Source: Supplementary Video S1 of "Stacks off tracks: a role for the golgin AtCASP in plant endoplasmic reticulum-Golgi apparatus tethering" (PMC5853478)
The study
The authors ask whether AtCASP, a coiled-coil protein anchored in cis-Golgi membranes, has a role in the physical link between Golgi bodies and the endoplasmic reticulum (ER). They compare Arabidopsis lines carrying a control Golgi marker, full-length AtCASP or a truncated AtCASP, using live imaging and optical tweezers.

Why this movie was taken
It is one optical trapping event in epidermal cells of a seedling cotyledon stably expressing mRFP-AtCASP-ΔCC, which lacks the coiled-coil domains but keeps the membrane anchor that targets it to the Golgi. Magenta: Golgi bodies (mRFP-AtCASP-ΔCC). Green: ER (GFP-HDEL). A focused infrared laser, not visible in the images, can hold and move Golgi bodies; ER membrane itself could not be trapped. For trapping on the confocal set-up, leaves were treated with latrunculin B to depolymerise actin and stop actin-based Golgi movement. Single confocal view, clock printed in the frames, 0 to 34.4 s over 23 frames (about 1.6 s apart). Scale bar 2 µm.

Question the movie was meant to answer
When the trap is applied to Golgi bodies in this line, how do the Golgi bodies and the nearby ER behave relative to each other?

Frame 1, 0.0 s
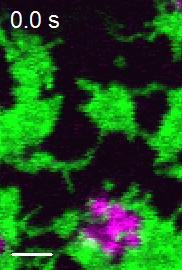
The cortical ER of this cotyledon epidermal cell forms one membrane network, with GFP-HDEL in its lumen showing broad cisternal sheets joined by thin tubules, one of which seems to end blindly. In leaf cells, Golgi stacks about a micrometre across sit close to this network and normally travel with it on actin and myosin. They exchange cargo with it at ER exit sites, through COPII and COPI carriers. Earlier trapping work showed that a captured Golgi body can pull an ER tubule along, which implies a physical tether, and cis-Golgi golgins are candidates for it.

Here the stacks carry mRFP-AtCASP-ΔCC, which keeps the membrane anchor but lacks the coiled coils that could reach toward the ER. It may therefore compete with native AtCASP and weaken the link. With actin depolymerised, directed Golgi movement should come mainly from the trap, so the test is whether ER follows a displaced stack.

At the start, the Golgi signal spans roughly 2.5 µm, too wide for one stack, so it is probably several clustered together. They nestle against and partly overlap an ER sheet, with a small ER punctum just beyond them. This closeness does not prove attachment, and a single frame cannot show whether the trap already holds them.

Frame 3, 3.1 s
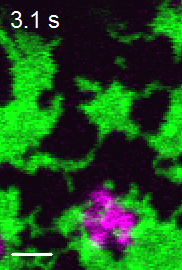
The Golgi cluster is starting to shift and rearrange while most of the surrounding ER holds its position. Its leading lobe has advanced roughly 0.4 µm toward the ER-free cytoplasm and closed most of the gap to the ER punctum, which itself has barely moved. The body of the cluster moved less, and the ER-free notch at its rear has become clearer, so the stacks are moving relative to one another as well as to the ER. With actin depolymerised, early trap force is a plausible cause, but thermal jostling could produce a displacement this small.

The large ER sheet alongside has not visibly followed. A small ER patch on the other flank has spread toward the stacks, and an ER-positive spot among them shifted slightly with them, so some local association may persist. Gaps and sheet edges also changed far from the Golgi, showing that ER remodelling continues without it; the patch's approach therefore need not mean it was pulled.

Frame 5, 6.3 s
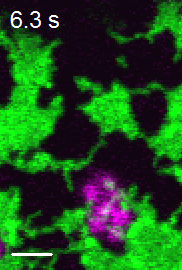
The Golgi cluster is now moving as a group in one direction, and ER directly against it seems to give way with it. Its leading edge advances about 0.7–0.8 µm farther into ER-free cytoplasm, mostly in the second half of the interval, and its rear edge follows by about 0.4 µm, drawing off the ER behind it. Sustained, accelerating movement with actin depolymerised makes trap force more likely than thermal jostling.

The ER response is mixed. The ER punctum has hardly moved, yet the cluster has overtaken it and Golgi signal now surrounds it. Most of the neighbouring sheet also stays put. But the ER strand that already ran between the stacks at 3.1 s has bowed forward, and the corner of the flanking sheet that it joins has advanced about 0.3 µm in the same direction as the stacks.

So a little ER does appear to follow, by less than half the distance the front stacks travel. A weak or yielding tether would do this, as expected if the truncated protein displaces native AtCASP. The stacks could equally be pushing ER that lies against them, or the strand may be remodelling on its own, above or below them within the optical section.

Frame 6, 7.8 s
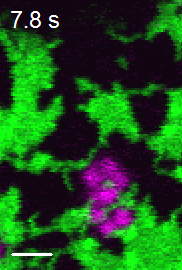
The Golgi cluster is splitting into a group that moves and a group that lags, and the ER that had followed it falls back. The leading stacks advance another 0.7 µm or so into ER-free cytoplasm, nearly reaching an ER tubule, while the rear stacks remain beside the large ER sheet. Trap force therefore seems to act mainly on the front stacks. The rear ones may lie outside its reach or be held by ER attachment or crowding, which this interval cannot distinguish.

The ER strand, bowed forward at 6.3 s, drops back by about 0.4 µm and now lies between the two Golgi groups, and the sheet corner it joins relaxes partway with it. The front stacks moved on at the same time, so this looks like ER recoiling after a weak hold on it gave way, though release of a simple push, or spontaneous remodelling, would look similar.

Elsewhere the ER holds its position: the punctum is almost where it was, now well behind the leading edge. No tubule visibly trails the front stacks, consistent with a weakened link in this line. Their Golgi signal is diffuse, however, so a thin or out-of-plane connection could be missed.

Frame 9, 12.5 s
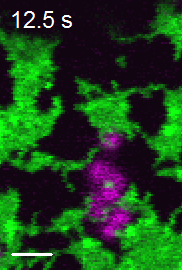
A single Golgi body now breaks away from the cluster and travels alone, and it runs into ER instead of drawing ER behind it. It first becomes distinct at the front by 11.0 s, then advances about 0.8 µm in the last 1.6 s to reach the next ER sheet. Its width, about 1 µm, fits one stack. Most of the leading stacks stay behind with the rear ones, so the trap probably now holds only this stack, and links between neighbouring stacks seem to give way too. A faint mRFP haze in the gap could be a stretched membrane connection or out-of-focus Golgi.

The ER punctum stays among the remaining stacks, and no new tubule spans the gap. The ER just ahead does change. The tubule beside the stack's path had run up to that sheet; at 11.0 s it is interrupted just as the stack comes alongside, and by 12.5 s it is faintly rejoined. A short stub at its junction with the sheet, already present at 7.8 s, lengthens to about 0.6 µm and points at the front of the stack at 11.0 s; by 12.5 s the stack covers it.

The stack may therefore have touched and disturbed this tubule, though a shift out of the optical section would also look like a break. With no ER following, the case for a weak Golgi–ER link strengthens. Overlap with the sheet could mean contact or simply stacking in depth.

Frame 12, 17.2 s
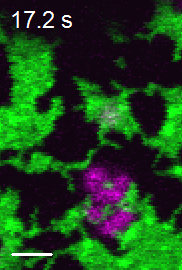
The isolated Golgi body keeps travelling without the stacks it left, and crosses onto the next ER sheet without visibly pushing or towing it. After slowing to about 0.3 µm by 14.1 s, it advances about 0.9 µm by 17.2 s, going from the sheet's margin to well within its outline. Passing over or under the sheet is more likely than passing through it, and the accompanying drop in mRFP signal probably means the stack has shifted out of the focal plane.

In its wake, the interrupted ER tubule is joined to the sheet again, clearly so by 14.1 s. The stub at that junction emerges from beneath the stack as a thin side branch and lengthens to nearly 0.9 µm. Because it was there before the stack arrived and grows out to one side instead of along the stack's path, it is unlikely to be a tether drawn out by the stack. Its extension looks like ordinary ER tubule growth, which here must proceed with actin depolymerised.

The front of the remaining cluster creeps back by about 0.2 µm while its ER punctum stays fixed. That could be slow relaxation after the trap's pull moved on, perhaps through residual links to neighbouring stacks or ER. The mRFP haze toward the cluster has faded, weakening the case for a stretched membrane link between stacks.

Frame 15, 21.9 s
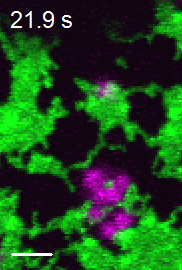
The isolated Golgi body completes its crossing of the ER sheet, and the sheet stays behind. The stack moves about 1.3 µm to the far margin, covering most of that by 20.4 s and then slowing. One side of it now emerges over ER-free cytoplasm, while the other still overlaps GFP-HDEL. Its mRFP signal is clearer again, so the earlier dimming was probably a focus change, not damage to the stack.

The sheet's pointed projection and its tubule connections remain close to their earlier positions, and its trailing part fills out slightly instead of being drawn forward. The thin tubule and side branch also stay in the wake, further weakening the idea that they tether the stack. Some ER now occupies the notch beside the stack; a short local pull is possible, but so is spontaneous remodelling, since a tubule also becomes continuous far from any Golgi. The remaining cluster and its ER punctum hold position, consistent with a trap acting on one stack.

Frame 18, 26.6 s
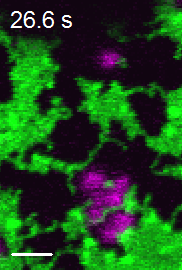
The isolated Golgi body now detaches cleanly from the ER sheet it had crossed. It moves about 1.4 µm in all: it clears most of the sheet by 23.5 s, creeps along while still touching the margin to 25.0 s, then jumps roughly 0.8 µm into ER-free cytoplasm by 26.6 s. That slow-then-fast release could reflect a brief, weak adhesion giving way under trap force, or simply uneven trap steering.

No ER tubule bridges the gap it leaves. The sheet's pointed projection and side tubules neither follow nor visibly recoil, as would be expected if a stretched tether had snapped. A small notch marks where the stack left, perhaps ER it had indented or that was hidden beneath it.

The stack now abuts a small ER punctum, but this was already there and has barely moved, so it was met rather than towed. The remaining cluster and its own ER punctum stay put, while tubules nearby remodel slightly. Together these support a weakened Golgi–ER link, though a link too thin for GFP-HDEL to reveal remains possible.

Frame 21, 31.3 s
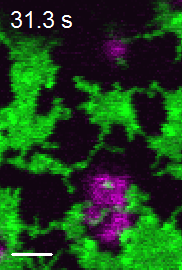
The isolated Golgi body leaves the second ER punctum and goes on alone, so that contact was no lasting tether. It moves about 0.65 µm away by 28.2 s, then turns and drifts sideways more slowly, ending beside the punctum again. The punctum stays in place throughout, as expected if the stack simply passes by. The change of direction probably reflects trap steering, and the dimmer mRFP a slight focus shift.

The stack now also lies at the end of an ER tubule reaching in from a neighbouring sheet. Faint ER was already there at 26.6 s and became more continuous as the stack arrived, so it was not drawn out behind the stack. New contact is possible, but the tubule's tip does not clearly follow the stack's sideways drift.

The crossed sheet still does not follow, though its margin thins into a finger-like projection, probably ordinary remodelling. In the remaining cluster, the front stacks close up around their stationary punctum in the last 1.6 s, again shifting relative to ER.

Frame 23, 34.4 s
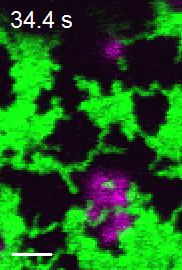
The isolated Golgi body has nearly come to rest, shifting only about 0.15 µm, which suggests that the trap is being held still or has released it; without actin the stack would stay put either way. It remains beside the ER punctum and the tip of the neighbouring tubule. With so little movement, this interval cannot show whether either contact is an attachment.

GFP-HDEL brightens across the whole network in the last 1.6 s, too fast and uniform for new lumenal protein, so this is probably a detection change, and the apparently fuller tubules should not be read as growth. The crossed sheet and the remaining cluster with its punctum hold position.

The stack ends about 6 µm from the cluster, with no continuous ER trail behind it. That supports a weakened Golgi–ER link when AtCASP lacks its coiled coils, but one event cannot establish it; the control and full-length lines are needed for comparison.

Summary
In leaf cells, Golgi stacks sit close to the ER and exchange cargo with it, and trapped stacks can pull attached ER strands, so a physical tether is thought to join them (PMC9585722). Here the stacks carry AtCASP without its coiled coils, and with actin depolymerised, directed movement should come mainly from the trap. At 0.0 s, probably several clustered stacks lie against an ER sheet. By 6.3 s the group has advanced past a nearly stationary ER punctum, while an ER strand among the stacks and the sheet corner it joins shift forward about 0.5 µm; by 9.4 s these have fallen back. One stack becomes distinct at 11.0 s, where it meets an ER tubule that is briefly interrupted, and breaks away by 12.5 s. It crosses the next sheet, comes free into ER-free cytoplasm by 26.6 s, passes a second ER punctum, turns, and nearly stops by 34.4 s between that punctum and the tip of another ER tubule, about 6 µm from the cluster. The stack thus behaves as though only weakly linked to the ER.

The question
The moved Golgi bodies separate from the nearby ER, which follows only slightly at first and then stays where it was. The key frames are 3.1–9.4 s, when a little ER shifts with the group and falls back; 11.0–12.5 s, when one stack leaves the cluster and its ER; 17.2–26.6 s, when it crosses a sheet and leaves it behind; and 29.7–34.4 s, when it comes to lie against an ER tubule tip, where a connection may have re-formed. For this event the answer is fairly clear. In a companion movie of the control Golgi marker, by contrast, an ER tubule stays at the trapped stack over many micrometres, and in another of this truncated line the ER follows at first and is then lost. A commentary on the study likewise describes ER dragging as reduced but not abolished by this truncation (PMC5853868). The mechanism is less certain from this movie alone: the trap is invisible, and thin or out-of-plane tubules could be missed.

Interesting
Both ER puncta stay almost fixed from 0.0 to 34.4 s, even as Golgi bodies pass or surround them. They may be anchored at ER–plasma membrane contact sites, which form stable, immobile ER spots in other leaf epidermal cells (PMC5100027). I am confident they are fixed, but only guessing why; co-imaging SYT1, VAP27 or NET3C would test this.

The front stacks left behind creep back by roughly 0.4 µm between 12.5 and 31.3 s, after the single stack has escaped, while the punctum among them stays fixed. A slow return suggests a soft, viscous link to neighbouring stacks or ER instead of a stiff spring, though slow drift of loose stacks is also possible. My confidence is low; recording recoil after trap shut-off in each line would help.

The thin ER side branch beside the escaping stack's path begins as a stub by 7.8 s, before the stack reaches it, and lengthens sideways to about 1.1 µm by 18.8 s, then keeps that length. It was therefore probably not drawn out by the stack. How it grows with actin depolymerised is unknown; microtubules or membrane tension are guesses, and comparing untrapped regions with microtubules imaged could test them.

